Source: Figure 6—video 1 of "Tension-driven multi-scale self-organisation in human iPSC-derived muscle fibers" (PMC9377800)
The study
The authors differentiate human iPSC-derived myogenic precursors into multinucleated muscle fibers on flat, unpatterned Matrigel-coated dishes. They study how the fibers, their bundles and their internal contractile structures (myofibrils, which are chains of sarcomeres) form, and what role mechanical tension plays.

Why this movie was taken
To follow the sarcomeric protein α-actinin 2 live in single fibers, alongside analysis of fixed, stained cultures. Cells are from an NCRM-1 iPSC line with mKate2 inserted by CRISPR at the endogenous ACTN2 gene; α-actinin 2 is a component of the Z-discs that border sarcomeres. No drug or other perturbation is described. Cultures were low density, imaged by spinning disc microscopy (60x, tiled z-stacks covering 10 µm in 1 µm steps). Single panel; the colours appear to be an intensity scale (dark purple low, yellow high), though the paper does not state this. One frame per 15 min, 0 to 47.75 h by the printed clock. Scale bar 20 µm. The culture day at the start is not given.

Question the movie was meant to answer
How does the distribution of α-actinin 2 along a living myofiber change over time, if at all, and where along the fiber?

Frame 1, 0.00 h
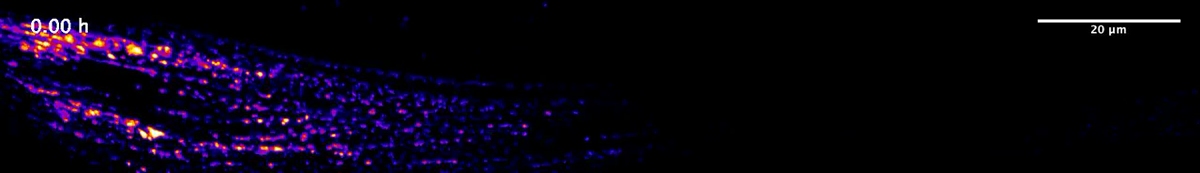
A multinucleated muscle fiber shortens through myofibrils, chains of sarcomeres in which myosin pulls on actin filaments anchored at Z-discs. α-Actinin 2 crosslinks those actin filaments at the Z-discs. Because mKate2 sits in the endogenous ACTN2 gene, the signal reports where the fiber's own α-actinin 2 concentrates, though not whether myosin and titin have joined it. In other muscle cells, small α-actinin bodies on actin bundles typically precede regular, laterally aligned Z-discs, and tension is thought to help order them. The movie asks whether and where this protein redistributes along one living fiber.

At the start, the fiber holds α-actinin 2 mostly as separate puncta and short streaks, an immature arrangement. Many lie in rows along the long axis, suggesting that actin bundles already set the direction. Within some rows neighbouring puncta sit roughly 2 µm apart, close to sarcomere length, but gaps and fused streaks interrupt them, and neighbouring rows are not in register, so no cross-striation spans the fiber. The protein is also graded: large, intense clusters fill two strands in the thicker part, while puncta grow small and dim toward the tapering region. The dark space between the strands may house nuclei, but nothing here labels them. Beyond the taper, α-actinin 2 is barely detectable; the fiber itself may extend farther.

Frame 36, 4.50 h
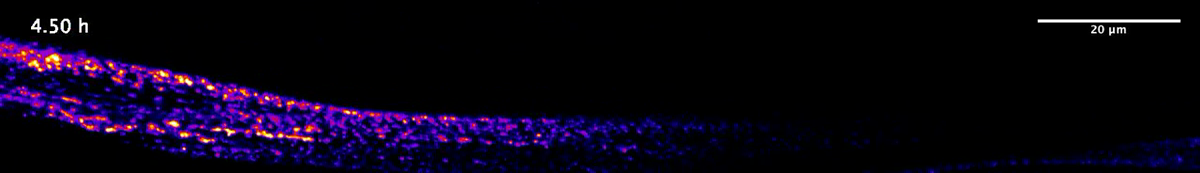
The fiber is becoming narrower, and detectable α-actinin 2 now reaches farther along it. In the thick part both margins draw inward, from about 15–19 µm apart to 11 µm, which drift alone would not produce. The likely cause is actomyosin tension pulling in a spread fiber, although lost adhesion or reshaping could do the same. Until about 2.5 h bodies in the thick part also slide several µm proximally, farther than those in the taper, so the mid-region probably stretches before the whole fiber shifts back distally.

Meanwhile puncta become denser in the former taper, and the faint signal extends roughly 20–30 µm farther. About half of that gain comes after 4.0 h, while the whole field brightens by about a third (3.75–4.5 h), so focus or display scaling may contribute alongside new assembly, sliding or tighter packing. α-Actinin 2 also gathers into a nearly continuous line along one margin, first clear around 2–3 h, perhaps where actin bundles are most taut.

Order has not clearly improved. A beaded row in the opposite strand is distinct until about 2.25 h, breaks up, and a similar row appears by 4.5 h, so rows still seem changeable, and no striations cross the fiber. A weak strand emerging at the far end may be the same fiber or a neighbor.

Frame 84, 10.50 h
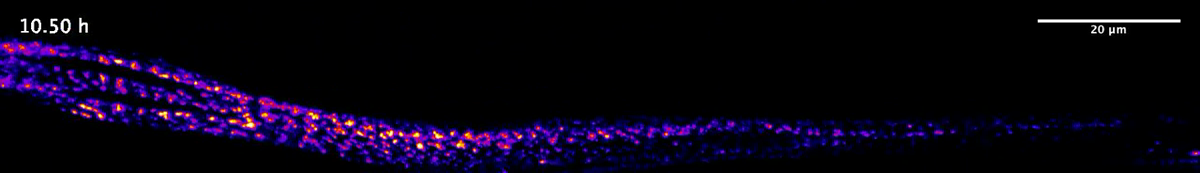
Α-Actinin 2 keeps spreading along the fiber, and its most intense zone shifts from the thick part into the former taper. The detectable signal advances steadily, by nearly 30 µm in 6 h, while a cluster in the thick part stays almost in place, so field drift cannot explain the spread. Local assembly, sliding along actin bundles, or extension of the fiber end remain possible; only total intensity could separate new protein from redistribution.

In the thick part, the two strands give way to three or four looser parallel rows. The fused streak in one strand fragments between about 5.5 and 7.5 h, so it was not a stable structure. Toward the tip, puncta fall into nearly single file, probably along narrow actin bundles. Cross-striations are still missing.

The weak distal strand is probably a neighbor: its end withdraws from this fiber, fastest from 5.5 to 6.5 h, with α-actinin 2 concentrated near its tip, perhaps after losing adhesion.

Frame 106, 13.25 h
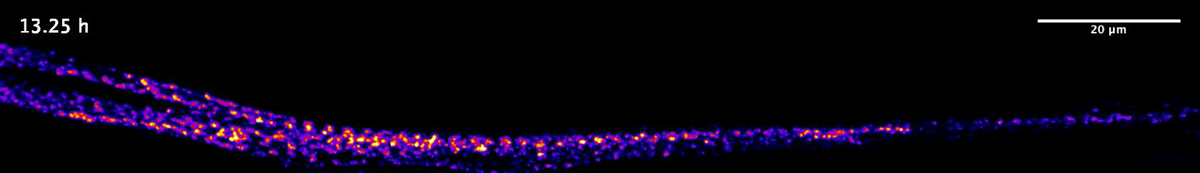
The fiber is stretching along its mid-region while it reorganizes its looser rows of α-actinin 2 into fewer strands. From 11.75 h bodies in the thick part slide about 4 µm proximally, while those toward the tip move about 3 µm distally, so the two ends separate by roughly 7 µm and drift cannot be the cause. Pull between distant adhesions or outward growth of the tip could do this. In the thick part, the inner rows draw toward one strand from about 11.75 h, and by 13.25 h two strands flank a long dark gap. Actomyosin tension may be bundling the actin beneath them; a nucleus or vacuole pushing them apart could look similar.

Toward the tip, the faint side strand merges into a narrower main row, with dense clusters near its end. The abrupt drop beyond them holds its position from 11.75 h although bodies beside it move, so it may be a tile seam rather than a fiber boundary.

The distal signal advances about 10 µm, mostly after 12.25 h, and reaches the field edge, so further extension cannot be measured here. The neighbor's faint end also fades from view.

Some strands are more tightly beaded, with puncta about 1 µm apart or less, shorter than typical mature sarcomeres. No striations cross the fiber, so consolidation is preceding lateral alignment.

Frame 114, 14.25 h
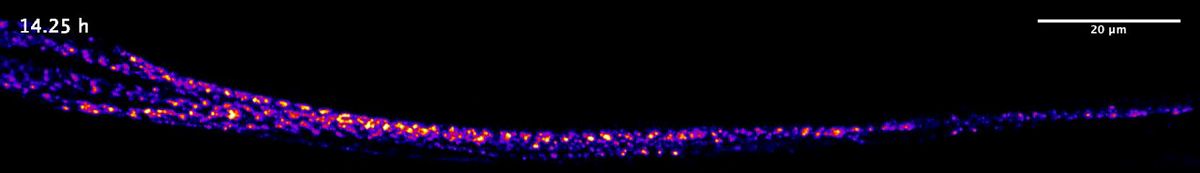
The fiber draws its mid-region into a narrower cable, mainly in the last 15 min, when the side rows of α-actinin 2 close up beneath one margin and leave only a faint thread along the other. An actomyosin pull or local loss of adhesion could do this; either would brighten the projection by packing, without added protein.

Along the upper margin of this region, five neighboring α-actinin 2 bodies stay about 2.6 µm apart throughout the hour, near sarcomere length, even as the fiber shifts sideways. Such persistent spacing suggests they are held in one actin chain, perhaps an early myofibril, although myosin and titin are not seen. The bodies end up elongated along the fiber rather than across it, and adjacent rows remain out of register, so these are not aligned Z-discs.

The two-strand arrangement at 13.25 h was transient: strands in the thick part separate again into at least three. Distally, little changes, and the intensity step stays fixed, supporting a tile seam.

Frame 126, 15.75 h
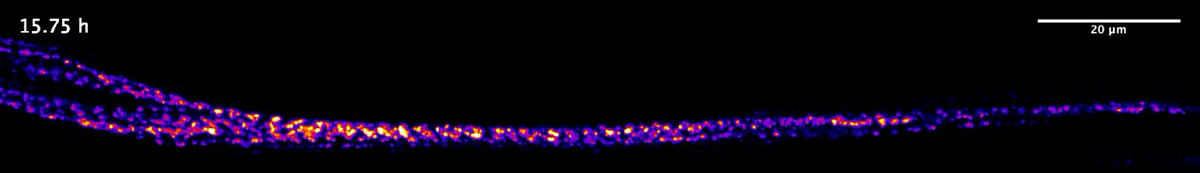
The fiber finishes drawing its mid-region into a single straight cable, mostly between 14.5 and 15.0 h. The faint marginal thread of α-actinin 2 disappears into the main body, and the separate rows farther along close into one dense mesh. The curved fiber straightens, leaving a sharper bend where the cable forks into the thick part's strands.

Its two ends also move apart: a large cluster near the fork shifts about 2–3 µm back toward the thick part, then holds, while a distal streak creeps about 3–4 µm outward from 14.75 h. A fiber pulled taut between adhesions could do this, though bodies sliding or exchanging along actin would look similar.

The streak's sharp end advances with it while fainter α-actinin 2 beyond barely moves, which weakens my tile-seam explanation. The fork cluster persists while changing from compact to hooked, so bodies remain deformable. Packing has outpaced ordering, and no striations cross the cable.

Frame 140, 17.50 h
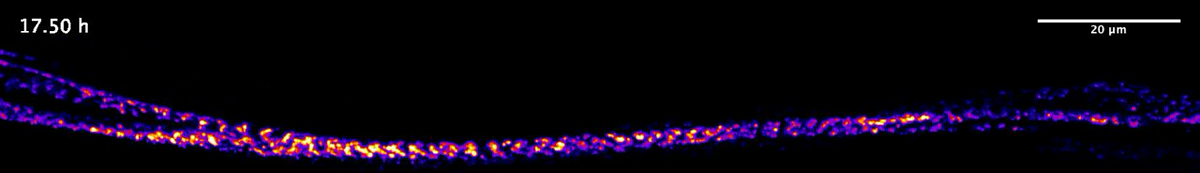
The fiber's mid-cable is gaining its first regular order. By about 17 h coarse α-actinin 2 bodies, several of them oblique or V-shaped, stand in a file roughly 3.1 µm apart and reach across much of the narrow cable. This is an early myofibril-like series, although the two sides of the cable are not clearly in register.

The thick part consolidates again. Near the fork, the inner rows close onto the lower strand, mainly between 16.25 and 17.25 h, leaving a dense bundle separated from the upper strand by a dark gap. This resembles the transient arrangement at 13.25 h, so strands probably bundle and loosen repeatedly. In the upper strand, four or five bodies keep roughly 2.5–3 µm spacing while shifting about 2 µm toward the thick part around 16.75 h, as expected if one actin chain links them.

The cable does not stay straight: it bows sideways again, perhaps because tension or anchorage changed unevenly. The distal streak advances about 2 µm after 16.75 h, and narrow gaps open behind it by 17.25 h, consistent with stretching.

Distally, faint beaded strands appear on both sides of the main row from about 16.0–16.75 h. The upper one diverges from it, suggesting a fanned fiber end, though a neighbor or structures entering focus are possible.

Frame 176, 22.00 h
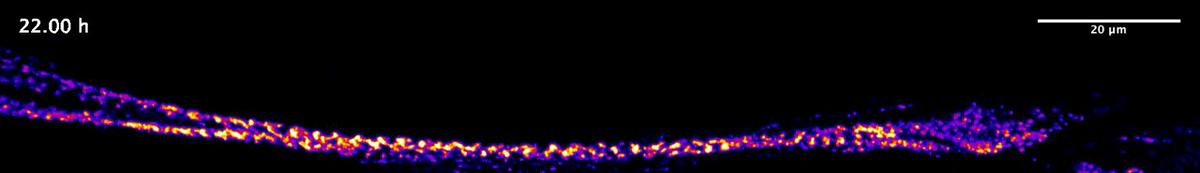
The fiber's α-actinin 2-rich end is retracting, reversing its earlier distal spread. The end becomes visible inside the field by about 19.0 h and withdraws roughly 15–18 µm by 22.0 h, fastest after 19.75 h. The bright cluster near it and the distal streak follow, the streak less far, so the region between them shortens. Its separate rows crowd into a blunt, brighter mesh, at least partly by packing. Loss of distal adhesion under actomyosin tension is likely; the pace of several µm per hour suggests gradual peeling or remodeling rather than one elastic snap.

The upper fanned strand retracts with the main row, supporting a shared fiber end, whereas the lower strand stays behind and is probably a neighbor.

In the thick part, inner rows again join two denser strands. The mid-cable keeps its file of coarse, often oblique bodies, most regular at 17.75–19 h and about 3.2 µm apart. It barely moves while the end withdraws, so the retraction is local. The bodies are periodic along the cable, but its two sides are not in register, so these are not yet aligned Z-discs. The narrow gaps I attributed to stretching were more likely stitching artifacts, given similar straight-edged breaks at 18.25 h.

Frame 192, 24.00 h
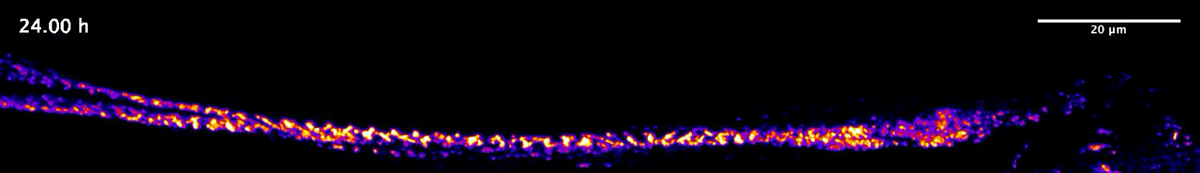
The fiber keeps retracting its α-actinin 2-rich end, but unevenly: the mesh creeps only 1–2 µm until 23.5 h, then moves about 3 µm in the last half hour. Its loose outer part closes up as well, so the dense edge withdraws roughly 8–10 µm overall. In the same half hour the mid-cable shifts about 2 µm the opposite way, toward the mesh, so the segment between them shortens from both sides. A sparse beaded row still points outward beyond the mesh, so the end thins rather than coming away cleanly. It probably remains tethered at a few adhesions while actomyosin pulls the rest in, although reduced outward support could look similar.

The distal streak moves back much less, and the segment between streak and mesh shortens by about 3 µm. The marginal arc of the mesh survives until 23.5 h and then folds into a compact cluster, so at least part of the brightening there is packing.

The cable also flattens its sag, and the lower strand near the fork broadens. Through this straightening, oblique α-actinin 2 bodies in the mid-cable keep a regular file about 3 µm apart, so periodic order along the fiber is now several hours old. Lateral register remains weak.

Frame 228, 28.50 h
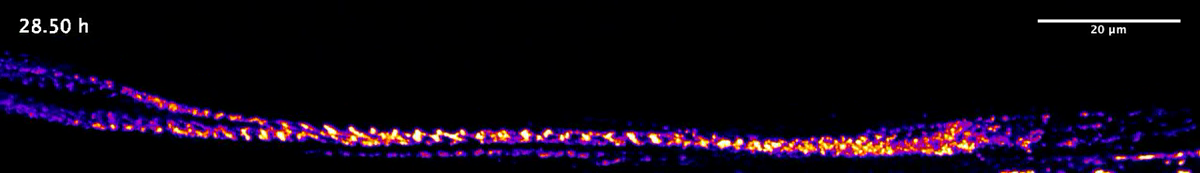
The fiber's retraction stops, and its mid-cable is becoming better organized. Between 24.5 and 27 h coarse α-actinin 2 bodies form the most regular file so far, about 3.0 µm apart over some 30 µm, several spanning much of the cable obliquely or crosswise. The two sides of the cable now agree better than chance, so neighboring chains are beginning to come into register. The bodies may be fused precursors of Z-discs, but their tilt remains irregular and myosin and titin are unseen.

Until 25.5 h most of the bundle, from thick part to mesh, shifts 3–6 µm distally together, while the neighbor beyond it does not follow. The mesh then jumps back about 4 µm at 25.75 h, in one step shared with the neighbor but not with the mid-cable. That step is probably a change in tile stitching, so whether the end itself regained and lost ground cannot be judged. Afterwards the mesh nearly holds, as expected if anchorage now balances actomyosin tension. The paler segment between streak and mesh fills in, leaving one dense, still unordered bundle.

Below the cable, scattered puncta join into a bowed, beaded strand that straightens by 27.75 h, probably a taut peripheral actin bundle, though a neighbor is possible. The thick part's strands separate further and dim. Beaded rows become aligned beyond the mesh, but their continuity with this fiber is uncertain across an apparent stitching break.

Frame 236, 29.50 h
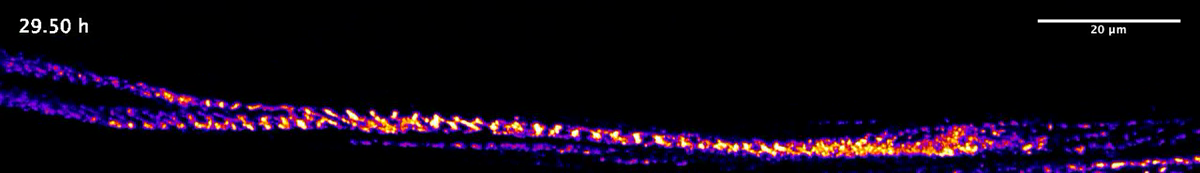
The fiber is shortening locally: its mid-cable and fork slide toward the distal α-actinin 2 mesh, which barely moves. A file of oblique bodies just beyond the fork travels about 3 µm distally after 28.75 h, while the upper strand's cluster follows by only 1.5-2 µm. The distance to the mesh therefore shrinks, and field drift cannot explain it. The mesh probably sits on firm adhesions while actomyosin draws the cable toward it, although slack released from the thick part could contribute. The cable also arches sideways by 1-2 µm, mostly near the end, much as a shortened or unevenly loaded cable would.

Four bodies in that file keep a spacing near 2.9 µm and their tilt throughout. They move as a unit, suggesting actin physically links them, and strengthening the case for early myofibril-like order at this site. They still do not form transverse, registered Z-discs.

The peripheral beaded strand's near end recedes about 6 µm, farther than the cable moves, so this strand is either shortening, sliding or losing α-actinin 2 there.

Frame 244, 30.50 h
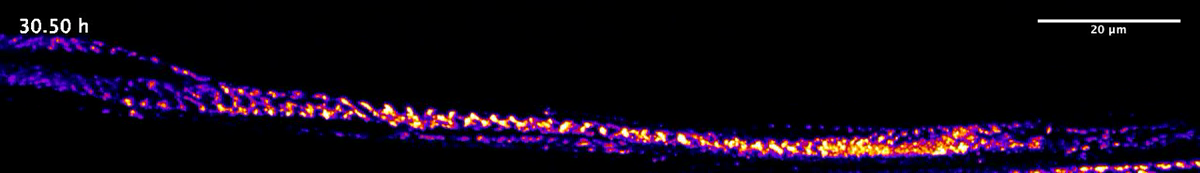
The fiber swings its thick part sideways and keeps shortening toward the distal α-actinin 2 mesh, which stays fixed. Both strands beyond the fork shift about 3 µm sideways together, mostly after 29.75 h, and the displacement shrinks along the cable to almost nothing at the mesh. Since drift would move everything equally, the cable probably pivots about firm distal adhesions as anchorage or pull changes beyond the field.

Bodies in the cable near the fork slide about 4 µm distally at a nearly steady pace, those nearer the mesh 1 µm or less, so the cable itself is compressed. The spacing of its oblique file falls with it, from about 3.0 to 2.7–2.8 µm, as expected if the units of the chain shorten together rather than the chain breaking up. The upper strand thins to a single file near the fork, consistent with stretching, though moving out of the imaged depth could also contribute. The lower strand loosens into separate rows that approach it, closing the gap just before the fork.

Away from the fork, the upper strand's oblique bodies sit roughly 2–2.5 µm apart, so near-sarcomeric spacing is not confined to the cable. The peripheral strand draws about 1 µm closer to the cable, while its near end becomes patchy. Straight, transverse striations are still absent.

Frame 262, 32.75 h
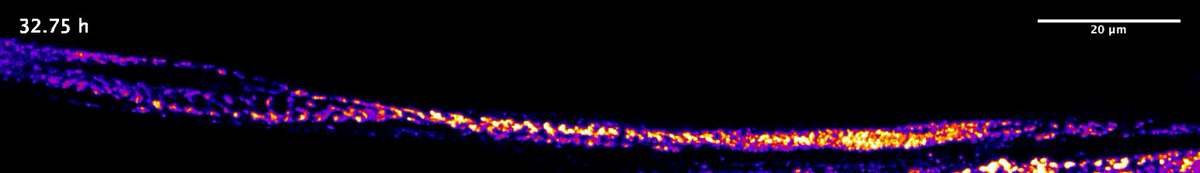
The fiber is shortening between its fork and the distal α-actinin 2 mesh, which stays nearly fixed until 32.5 h. A body in the upper strand slides about 5 µm distally, while a cluster in the lower strand hardly moves until the last half hour, so the two strands shear past each other, probably under uneven actomyosin tension or adhesion.

The fork itself moves about 10 µm, farther than that body, so the strands also separate along what had been cable. Their dark gap advances with it and pinches shut at the proximal field edge. A nucleus moving along the fiber could do this, though nothing labels one.

The peripheral strand closes onto the cable by about 32.0 h, favoring membership of this fiber. The mid-cable loses roughly a tenth of its length, and its coarse oblique file tightens with it, from about 2.7 to 2.5 µm, while losing contrast as bodies crowd together. The order is thus being compressed, and whether it also disassembles cannot be told from this signal.

In the last step the mesh, the neighbor beneath it and the rows beyond all jump about 4 µm proximally, and the image blurs and brightens, so the apparent slimming of the mesh there is probably a stitching or focus change. Bodies near the fork sit roughly 2–2.5 µm apart, but no registered striations span the fiber.

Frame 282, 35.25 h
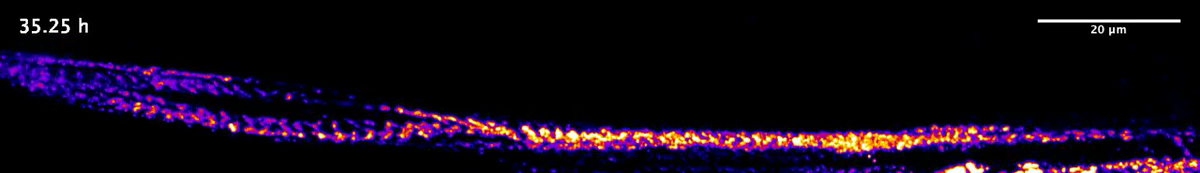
The fiber is shortening more strongly toward its distal α-actinin 2 mesh, and both strands of the thick part now travel together instead of shearing. Bodies in each slide about 10 µm distally, at a steady 4 µm per hour or so, while the mesh barely moves. The cable between fork and mesh therefore loses roughly a fifth of its length, becoming straighter and more evenly intense, at least partly by packing. Sustained actomyosin shortening against firm distal adhesions fits this steady pace better than an elastic snap, though proximal anchorage may also be giving way beyond the field.

Within the lower strand, an intense body and its two neighbors stay about 2 µm apart while travelling several µm, again suggesting that they are linked through actin. The upper strand fares differently: it widens into several rows proximally but stays sparse nearer the fork, where it lengthens by a few µm. The gap between the strands also extends distally with the fork. Some bodies lie crosswise or obliquely, but no registered striations span the fiber, so compaction still outpaces alignment.

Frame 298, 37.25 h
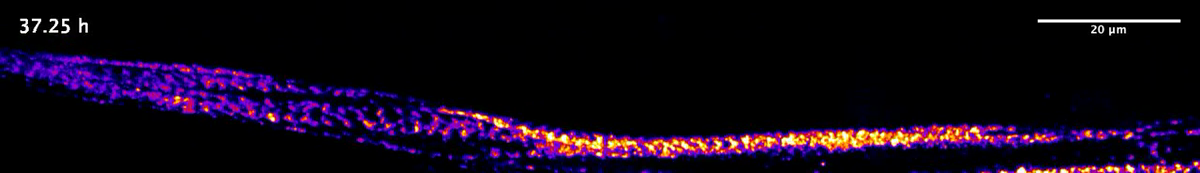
The fiber keeps drawing its thick part distally, but the shortening now falls mainly before the fork rather than in the cable. The intense α-actinin 2 body in the lower strand advances about 5–6 µm, at a steady 3 µm per hour or slightly less. The fork moves only 1–2 µm and the cable barely shortens, probably because the compacted cable now resists shortening or the pull has weakened. At the same time the distal cable and the mesh creep about 1.5–2 µm back toward the fork. Both sides therefore converge on it, and the distal anchorage is yielding slightly rather than rigid.

The intense body and its two neighbors stay about 2 µm apart throughout, strengthening the case that actin links them. In the upper strand, the intense streak's near end retreats about 6 µm toward the fork by 36.25 h, then stops, while bodies behind keep advancing. Shortening or local loss of α-actinin 2 could explain this.

The gap between strands narrows to roughly 1 µm above the moving body, as rows loosen into it. From about 36.25 h, a beaded strand separates beneath the fork, so merging of the peripheral strand was reversible. The cable bows slightly, and no registered striations span it.

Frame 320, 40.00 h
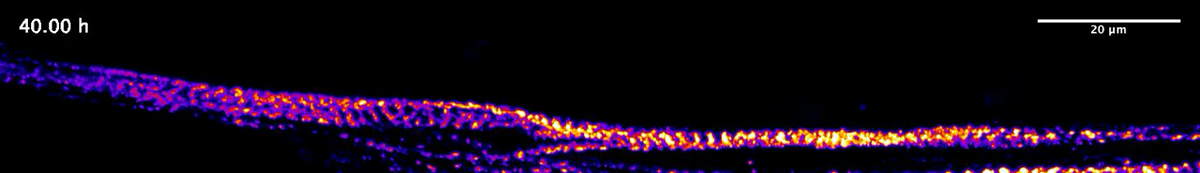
The fiber gains closely spaced, cable-wide striations. Late in the interval, clearest from 39.5 h, short α-actinin 2 bars about 2 µm apart cross much of the straightening cable between fork and mesh, where a coarser file near 3 µm stood before the cable shortened. Similar oblique or crosswise bars line up before the fork from about 38.5 h. Tracked stretches of this part of the cable have lost roughly 20–40% of their length since 28 h, enough to account for much or all of the tighter spacing, so the bars are probably the old series drawn together and aligned rather than a wholly new one. Neighboring chains are coming into register, giving early Z-disc-like striations, though they remain patchy and myosin and titin are unseen.

The thick part closes its central gap by about 38.5 h, becoming one narrower, brighter band, at least partly by packing. Its intense lower body keeps moving distally at roughly 3 µm per hour, while the cable beyond the fork and the mesh creep 1.5–3 µm the other way, so shortening still falls mainly before the fork.

The upper streak regains about 5–6 µm proximally by 37.75 h, so its earlier retreat was probably a local α-actinin 2 change rather than shortening. Meanwhile the peripheral strand unzips several µm along the cable, suggesting that it is not incorporated into the aligning bundle.

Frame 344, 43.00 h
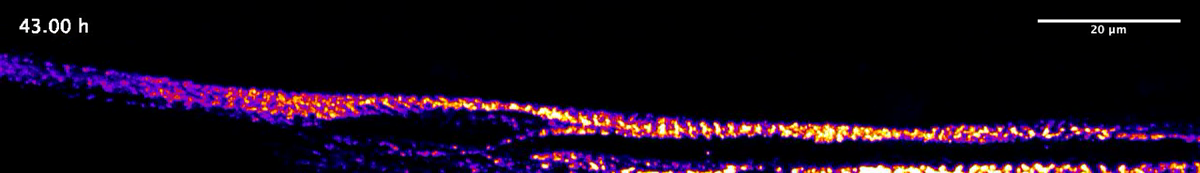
The fiber keeps its early striations in the cable but loses them before the fork. α-Actinin 2 bars about 2 µm apart recur between fork and mesh at nearly every step, clearest at 42.0–43.0 h, and the two sides of the cable now match well there, so lateral alignment is persistent, though still patchy. This cable is straight and ends in the nearly fixed mesh, so sustained tension may help hold its chains in register.

Before the fork, the lower rows with oblique bars withdraw or close up, mainly by 41.5 h, leaving a narrow strand. The thick part slides distally by 2–3 µm until about 41.5 h and then almost stops. The wide end of its dense zone retreats several µm by 43.0 h and brightens, but its bodies shift proximally by at most about 1 µm. The retreat is therefore mostly its lower rows closing onto the thin strand or losing α-actinin 2, not a recoil, and the thin strand lengthens because the zone's edge steps back along it. A lens-shaped dark gap expands beneath it, possibly around a nucleus.

The peripheral strand draws closer to the cable near their junction, so its unzipping has stopped.

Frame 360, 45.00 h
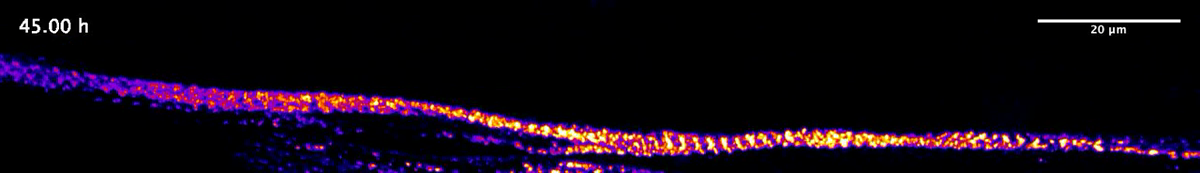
The fiber holds its early striations while the cable around them bends. Between fork and mesh, α-actinin 2 bars just under 2 µm apart recur throughout, and a bright bar near the fork can be followed for most of the interval, shifting only 1–2 µm along the axis. From about 44.25 h this segment bows sideways relative to the mesh, leaving a wavy cable. Neighboring chains are therefore probably physically coupled at these sites, and register does not need the straightness I linked to it earlier, though tension may still help.

Before the fork, the thick part resumes its distal slide. The dense zone extends along the thin strand from about 43.5 h, and its bodies move 1–3 µm distally, mostly after 44.0 h, while the thin strand shortens and thickens. Renewed shortening toward the distal anchorage fits, and the bending may reflect slack as the thick part pushes up to the cable. The lens-shaped gap collapses mainly between 43.5 and 44.0 h, as the thin strand and beaded rows opposite approach each other. A nucleus leaving could allow this, but none is labelled.

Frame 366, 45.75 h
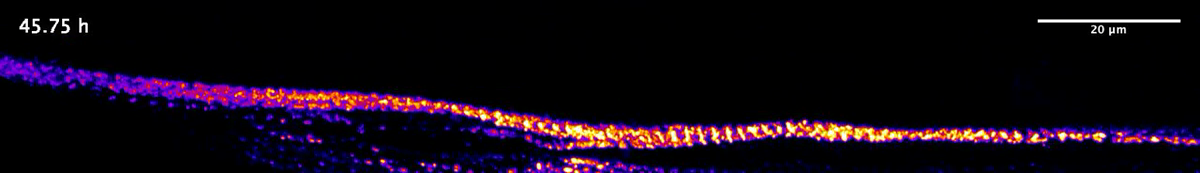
The fiber keeps its lateral register while its thick part slides distally. Between fork and mesh, four or five neighboring α-actinin 2 bars can be matched individually through all 45 min, 1.5–2 µm apart and shifting less than about 0.5 µm along the axis, with their tilts largely kept. Such stability suggests crosslinked, coupled neighboring chains, although the bars still break into lumps and grade into unordered mesh. The wavy bend persists too, so register again survives without straightness.

Before the fork, the intense end of the thin strand, the dense zone behind it and the tip of the lower strand each move roughly 2–4 µm distally, mostly by 45.5 h, then pause. This continues the slide begun near 43.5 h, and probably reflects actomyosin shortening against the stationary striated segment.

A sideways shift of about 1 µm by 45.25 h involves nearly the whole fiber, so drift may explain it.

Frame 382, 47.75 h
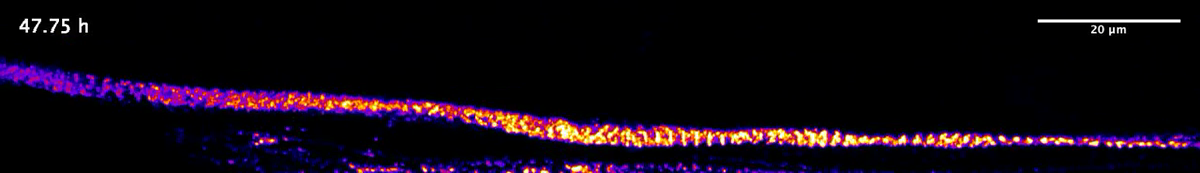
The fiber straightens its striated segment without losing register. The wavy bend flattens by about 46.75 h, yet α-actinin 2 bars just under 2 µm apart still cross the cable between fork and mesh through 47.75 h, though patchily. This supports coupling between neighboring chains, and taking up slack under actomyosin tension could explain the straightening. Toward the tip, beads fall into a more regular narrow file, but whether they border sarcomeres is unknown.

The striated segment and the mesh now slide about 2–3 µm proximally, while the thick part advances 4–5 µm distally, so both sides converge near the fork. Contraction centered there would do this, and the distal end is giving way a little. The lower strand's tip zips into the cable by 46.75 h, and the thin strand thickens. Scattered bodies below move about 6 µm proximally, mostly from 46.0 to 47.0 h. They move against the thick part beside them and are therefore mechanically separate from the main bundle, perhaps in a detaching strand or a neighbor.

Over the movie, α-actinin 2 went from scattered rows to a compact cable. Order appeared first as a file about 3 µm apart in the mid-cable, then, after shortening, as registered bars about 2 µm apart between fork and mesh rather than along the whole fiber.

